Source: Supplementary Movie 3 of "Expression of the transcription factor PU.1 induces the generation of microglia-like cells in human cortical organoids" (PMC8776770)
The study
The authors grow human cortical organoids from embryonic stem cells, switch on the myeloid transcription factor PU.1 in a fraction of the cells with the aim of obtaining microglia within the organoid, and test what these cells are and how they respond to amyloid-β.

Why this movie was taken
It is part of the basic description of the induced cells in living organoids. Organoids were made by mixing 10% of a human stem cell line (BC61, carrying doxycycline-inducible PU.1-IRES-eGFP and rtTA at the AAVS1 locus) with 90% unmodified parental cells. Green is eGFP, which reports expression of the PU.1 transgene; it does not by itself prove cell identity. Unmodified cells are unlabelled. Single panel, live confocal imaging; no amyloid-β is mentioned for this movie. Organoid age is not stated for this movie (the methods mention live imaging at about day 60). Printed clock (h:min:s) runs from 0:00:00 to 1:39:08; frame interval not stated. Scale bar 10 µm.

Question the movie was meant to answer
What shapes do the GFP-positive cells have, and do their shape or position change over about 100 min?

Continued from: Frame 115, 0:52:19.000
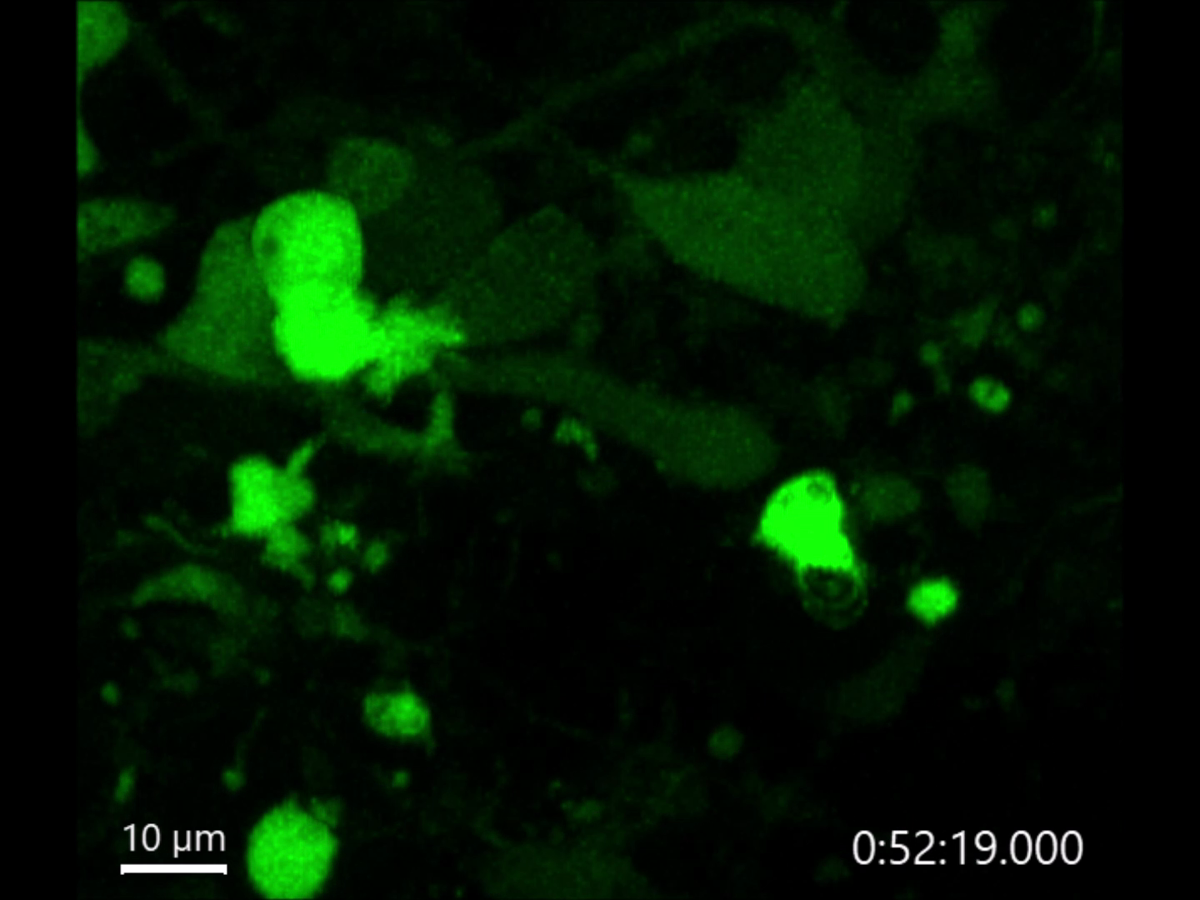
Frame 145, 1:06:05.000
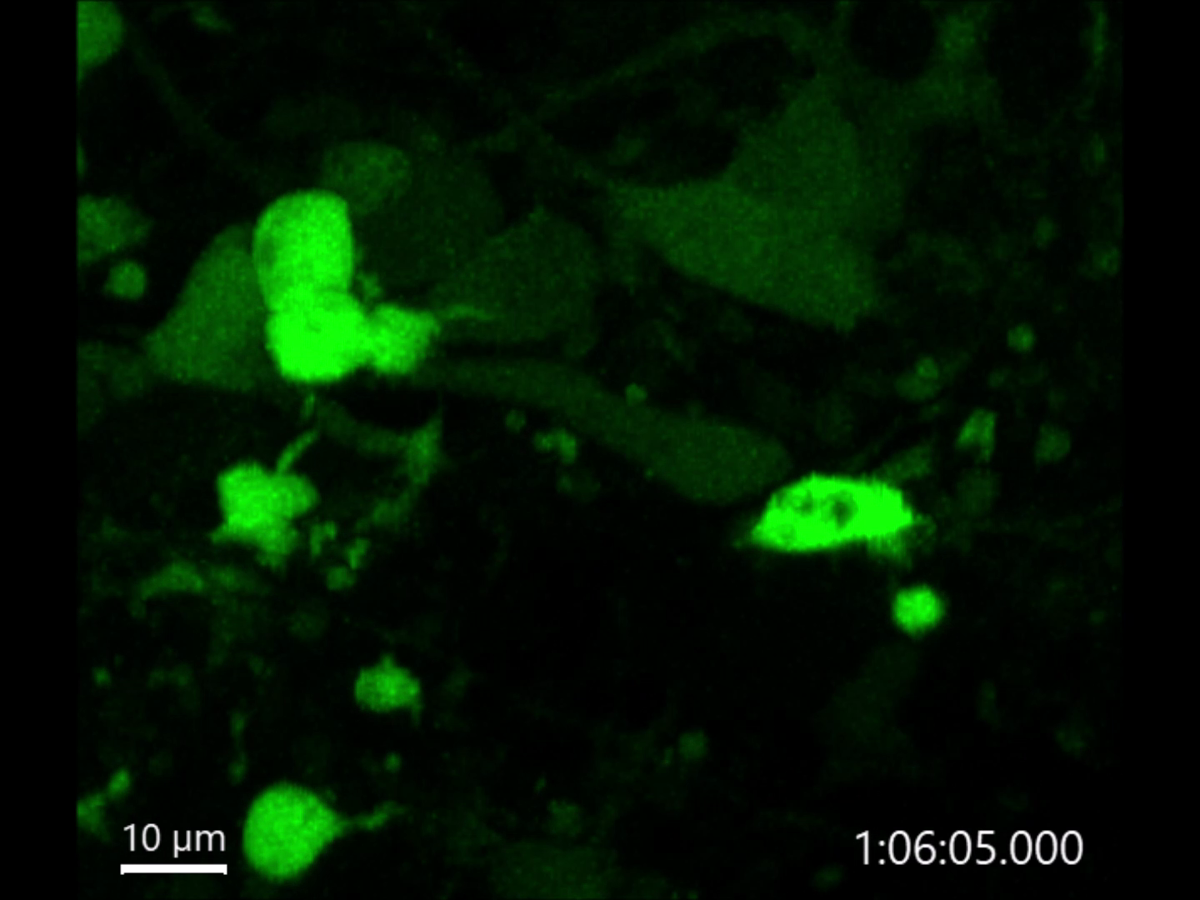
The vacuolated cell resorbs its cup and repolarises toward the small dim body beside it, lengthening rather than travelling. By 55:05 the 6 µm ring is gone and the body is a compact oval with no comparable compartment in this plane, which favours a transient ruffle or collapsed cup over a retained large vesicle. Fingers appear by 57:50 and, by 1:00:35, lengthen and spread a veil over part of the dim body. By 1:03:20 the front bends toward the small compact cell, occupying the place of the dim body, and a round eGFP-poor compartment of 2-3 µm sits at the bend. That could be a vacuole, a new phagosome or a gap in a fold; engulfment of the dim body cannot be separated from overlap or displacement. By 1:06:05 the cell is a roughly 16 µm spindle with several vacuoles, its rear nearly in place, suggesting actin-driven protrusion against an anchored rear.

The round compact cell turns angular, rounds, then again grows a thin process of about 6 µm, splayed at its tip at 1:03:20. The cluster's lobe retracts to a rounded form with one thin spike. The large dim cells stay stable.

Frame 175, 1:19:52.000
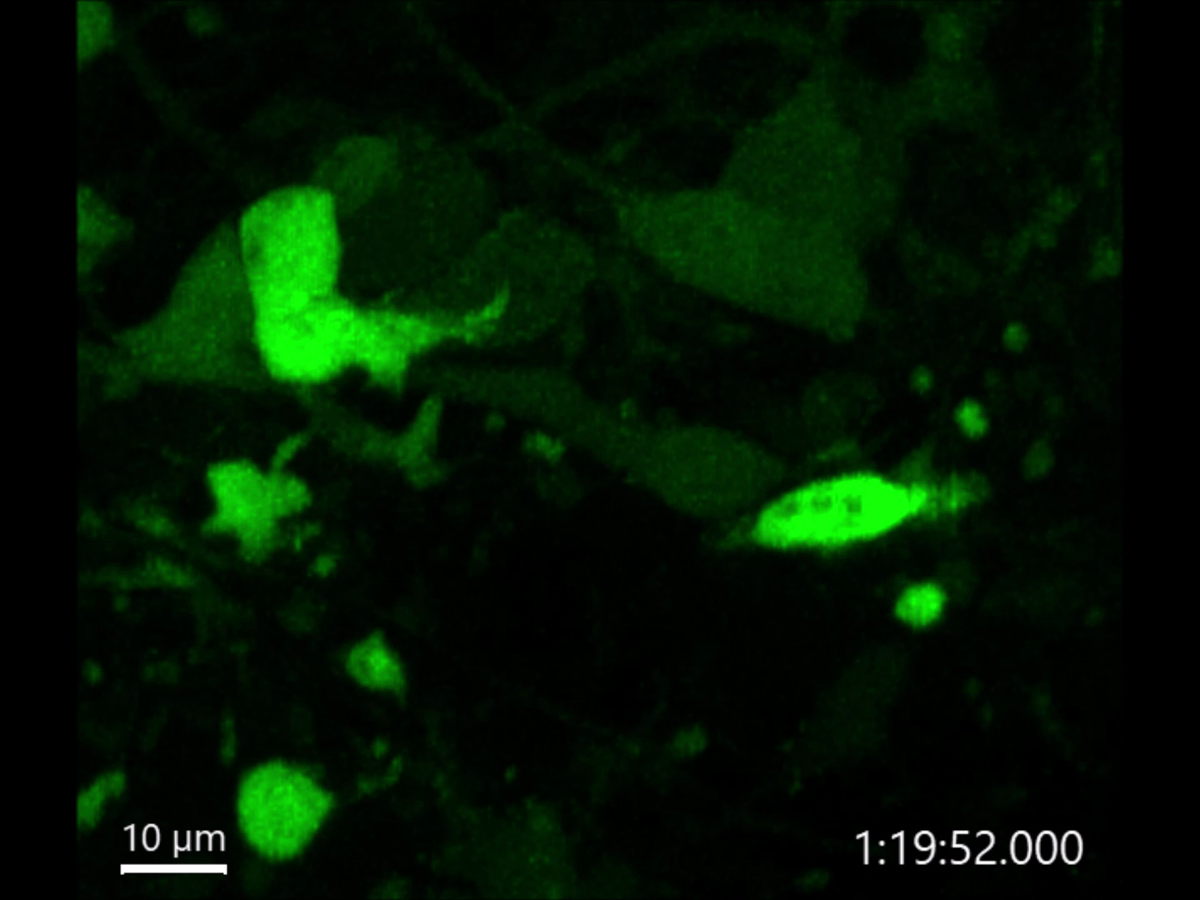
The vacuolated cell repeatedly probes the small compact cell near its front, angular at first and now a round body about 4 µm across, then lets it go without visible uptake. By 1:08:51 fine spikes fringe its front, and by 1:11:36 a necked, branched arm passes beside the body. The arm gives way to a short looped hook by 1:14:21. By 1:17:06 the whole front tapers into a fingered tip that touches or overlaps the body, suggesting actin protrusion with contraction driving cytoplasm forward. By 1:19:52 the tip has withdrawn, the body remains, and the spindle points elsewhere with faint spikes. Contact without engulfment would fit surveillance, but overlap in depth could mimic it. The cell's rear stays nearly anchored, with a faint tail trailing from it. eGFP-poor compartments are visible in every view, one of them large again at 1:17:06, favouring vacuoles or phagosomes over a transient fold.

The cluster's lobe lengthens into a ragged, curved process, shortening briefly at 1:17:06. The round compact cell thickens its process at 1:11:36 and draws it back to a point by 1:14:21. A small eGFP-positive crescent appears about 6 µm beyond that point by 1:17:06, and a faint curved process lies there at 1:19:52, so its fine process probably persists near the edge of the focal plane. The large dim cells stay stable.

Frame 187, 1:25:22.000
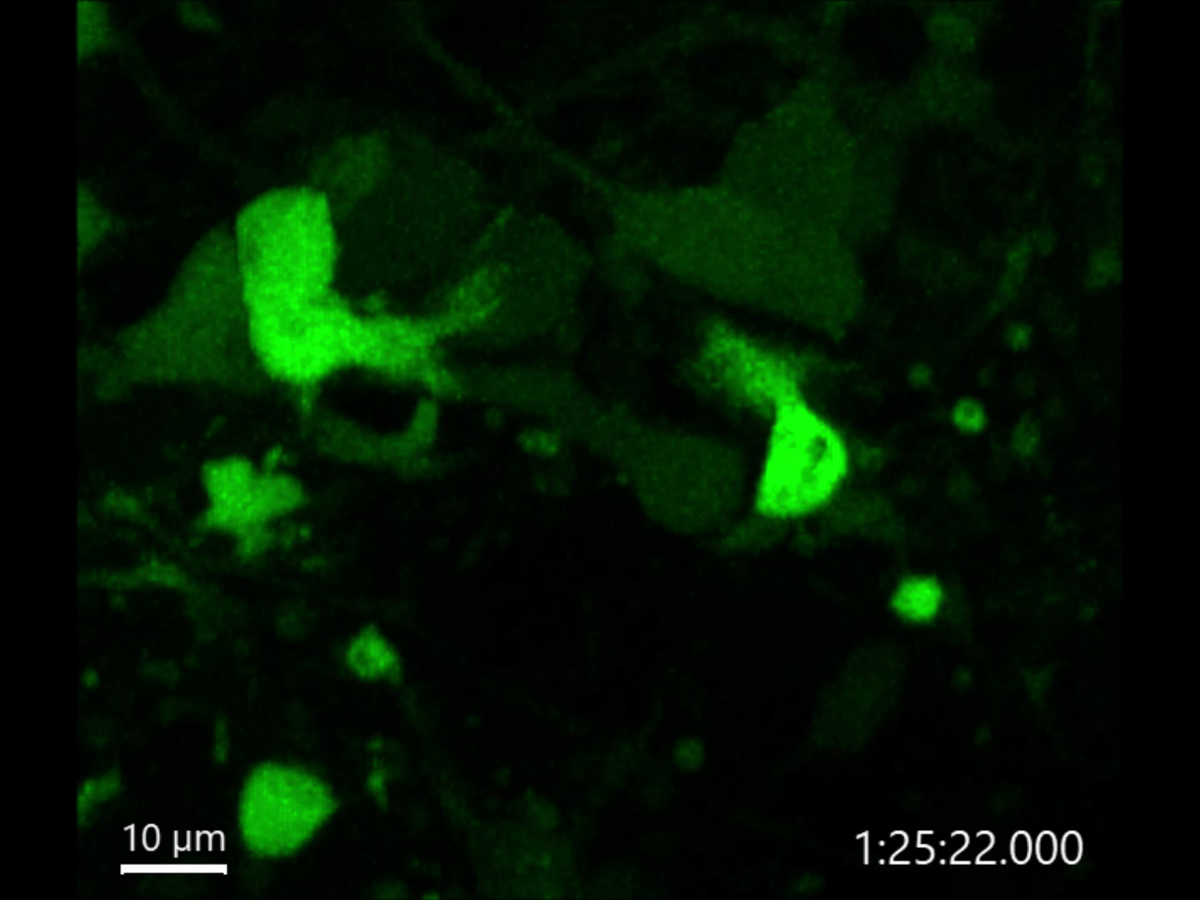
The vacuolated cell turns its protrusive axis by more than a right angle, pivoting on its rear instead of leaving it. By 1:22:37 it has pulled in the spiked end and swollen sideways into a wedge with a frayed, veil-like front. By 1:25:22 the body is a compact dome, and a broad, ragged arm about 10 µm long reaches between the bulbous end of the long dim cell and the large dim cell. Most of the body's mass has shifted some 4-5 µm, well beyond drift, yet its rear corner moves only 2-3 µm. Probably branched actin builds the new front while actomyosin drives cytoplasm forward; faint material at the old rear may be trailing membrane. As the body withdraws, a small dim body becomes visible close to where one was covered at 1:03:20, which favours overlap over engulfment. Small eGFP-free compartments persist as the body reorganises, favouring true vacuoles. The small round body it had probed also stays outside, further evidence against uptake.

The cluster's lobe shortens into a spiky fan, then re-extends as a forked process. Near the round compact cell a crescent cups a tiny eGFP-positive dot at 1:22:37, and only a fragment beside the dot remains by 1:25:22; a link to that cell is not visible. The round cell's body and the large dim cells change little.

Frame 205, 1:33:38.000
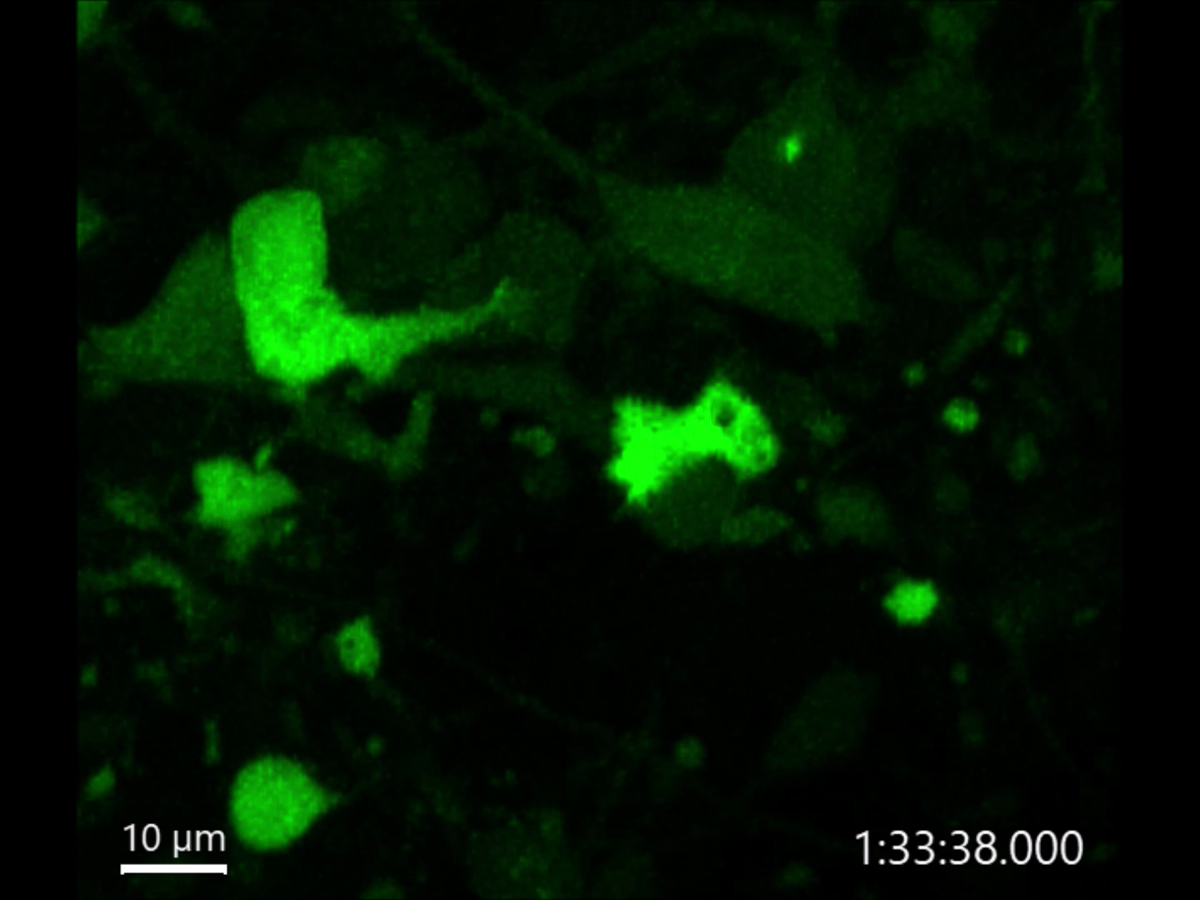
The vacuolated cell first reaches for the large dim cell, then abandons that direction and moves its body. By 1:28:07 its broad arm has become a narrow stalk about 10 µm long with a fan-shaped end at the large dim cell's edge; touching and overlapping in depth look alike. By 1:30:53 the arm has shortened and forked. By 1:33:38 the cell drapes over the bulbous end of the long dim cell, with a dense, spiky front and a trailing half that carries the eGFP-free compartments. Its centre moves 6-7 µm in under three minutes and the rear leaves its old corner, so the rear anchorage is not permanent. Adhesions probably released there as actomyosin pulled the rear forward. A dim, elongated fragment stays behind at the old corner, perhaps membrane left on release or a separate process. The bulb remains visible below the cell, and the small dim body and small round cell lie clear of it, so none of them has been engulfed.

A bright speck appears within the large dim cell's outline, origin unclear. The cluster's lobe narrows to one tapered process. The round compact cell shows a faint thin process toward the tiny dot at 1:28:07 and 1:30:53, which is only a short point by 1:33:38.

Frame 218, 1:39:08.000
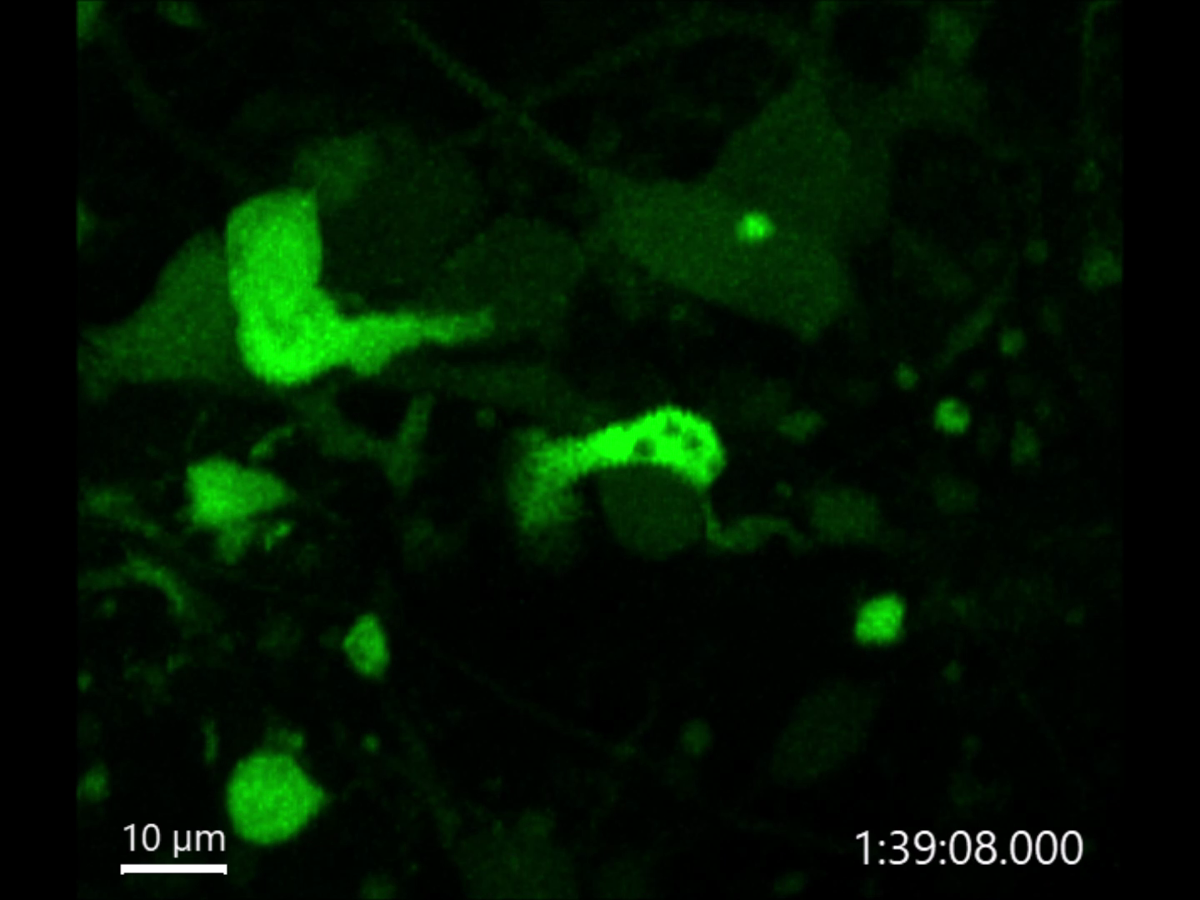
The vacuolated cell now wraps along the bulbous end of the long dim cell rather than moving past it. By 1:36:23 the dense, spiky front has become a narrow neck with a faint, broad fan, the leading edge having advanced roughly 10 µm. The faintness suggests a thin lamella, or a front leaving the focal plane. By 1:39:08 the neck has refilled with cytoplasm and the fan bends round the bulb's far side, while the vacuole-bearing body flattens along it, lying between the bulb and the rest of the long dim process. The cell is probably crawling over it as a substrate; a partial phagocytic cup would look similar, but no closure is visible. A thin strand joins its rear to the dim fragment left at its old rear position, which fits a retraction fibre, though another cell's process could look the same.

The bright speck travels about 7 µm beyond drift, mostly before 1:36:23, and crosses between what look like two overlapping dim cells, favouring a process or fragment above or below them. The cluster's process frays, then smooths.

Across the movie, compact cells remodel within minutes. The vacuolated cell alone clearly travels: its rear creeps roughly 8-10 µm one way by about 1:17, then the cell doubles back, so its movement is not sustained in one direction.

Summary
In this organoid, forced PU.1 is expected to drive myeloid gene programmes; the eGFP reports transgene expression, not the fate reached. Two kinds of labelled cell dominate. Large, dim cells, some with thick processes, change only gradually. Compact, strongly expressing cells rebuild theirs within minutes, probably through branched actin assembly and actomyosin contraction, but unequally: the round cell keeps a steady body while repeatedly extending and withdrawing one or more thin processes, whereas the cluster's lobe keeps changing.

The vacuolated cell is the most active. It reshapes one lobe by 5:30 and replaces another by 13:46, while the neighbour it overlaps narrows and is lost from view by 41:18. It extends an arm of about 13 µm at 41:18, forms a transient ring-like cup at 52:19, and is a spindle of about 16 µm at 1:06:05. Its rear creeps forward in steps, about 8-10 µm beyond drift by 1:17, moving slowly after 52:19 while the front probes. It then turns back, releases that rear by 1:33:38, and by 1:39:08 drapes over the bulbous end of a long dim cell. It ends about 10 µm from where it began, suggesting local exploration.

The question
The movie answers the question clearly for shape and partly for position. The eGFP-positive cells include large smooth bodies, round cells, and angular, lobed, spindle-shaped or arm-bearing compact cells. Comparing 0:00:00, 22:02, 52:19, 1:19:52 and 1:39:08 shows strong remodelling in the vacuolated cell and the cluster. The large dim cell's outline drifts slowly from rounded to pointed, probably a change of optical section. For position, the vacuolated cell creeps one way and then clearly relocates between 1:25:22 and 1:39:08. The round and rosette-like cells shift together by about 6 µm in the last 50 minutes, which uneven tissue deformation could explain. That deformation, possible focus changes and one strongly moving cell limit the measurement. Damage-directed microglial processes advance at about 1.6-2.6 µm/min in mouse cortex [PMC6513965] and 3.8 µm/min in slices [PMC12993954], similar to or slower than the long arm here, but without an eGFP-only control neither identity nor PU.1 dependence is established.

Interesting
First, motility differs among labelled cells. Large dim cells may have kept a neural fate at low PU.1 dose, while every clearly resolved bright compact group changes an edge or process, the round cell mainly through thin processes. Brightness therefore goes with motility here but does not set its amount. Confidence is high for the difference, low for the cause. Doxycycline titration, with tracked cells then stained for PU.1, IBA1 and MAP2, would test it. Arp2/3 inhibition would test the mechanism, since it impairs microglial surveillance but spares chemotaxis in mouse slices [PMC12993954].

Second, eGFP-free compartments recur in the vacuolated cell and remain at 1:39:08, alongside transient cups. They could be macropinosomes, phagosomes or stress vacuoles; saturated eGFP may hide them between about 33 and 60 minutes, so their apparent loss then is weak evidence. Confidence is high that compartments exist, low that they contain cargo. Fluid-phase dextran, pH-sensitive bait and LAMP1 imaging could distinguish these.

Third, contacts look alike but end differently. The first neighbour disappears under the vacuolated cell, whereas a small dim body covered at 1:03:20 probably reappears by 1:25:22, and the probed round body is never taken in. At the end the cell lies between a dim cell's bulbous end and its thick process, which earlier looked continuous. Crawling across, wrapping, deformation and overlap in depth all remain possible. Confidence is low. Rapid z-stacks with separately labelled membranes, plus integrin blockade, would test this.

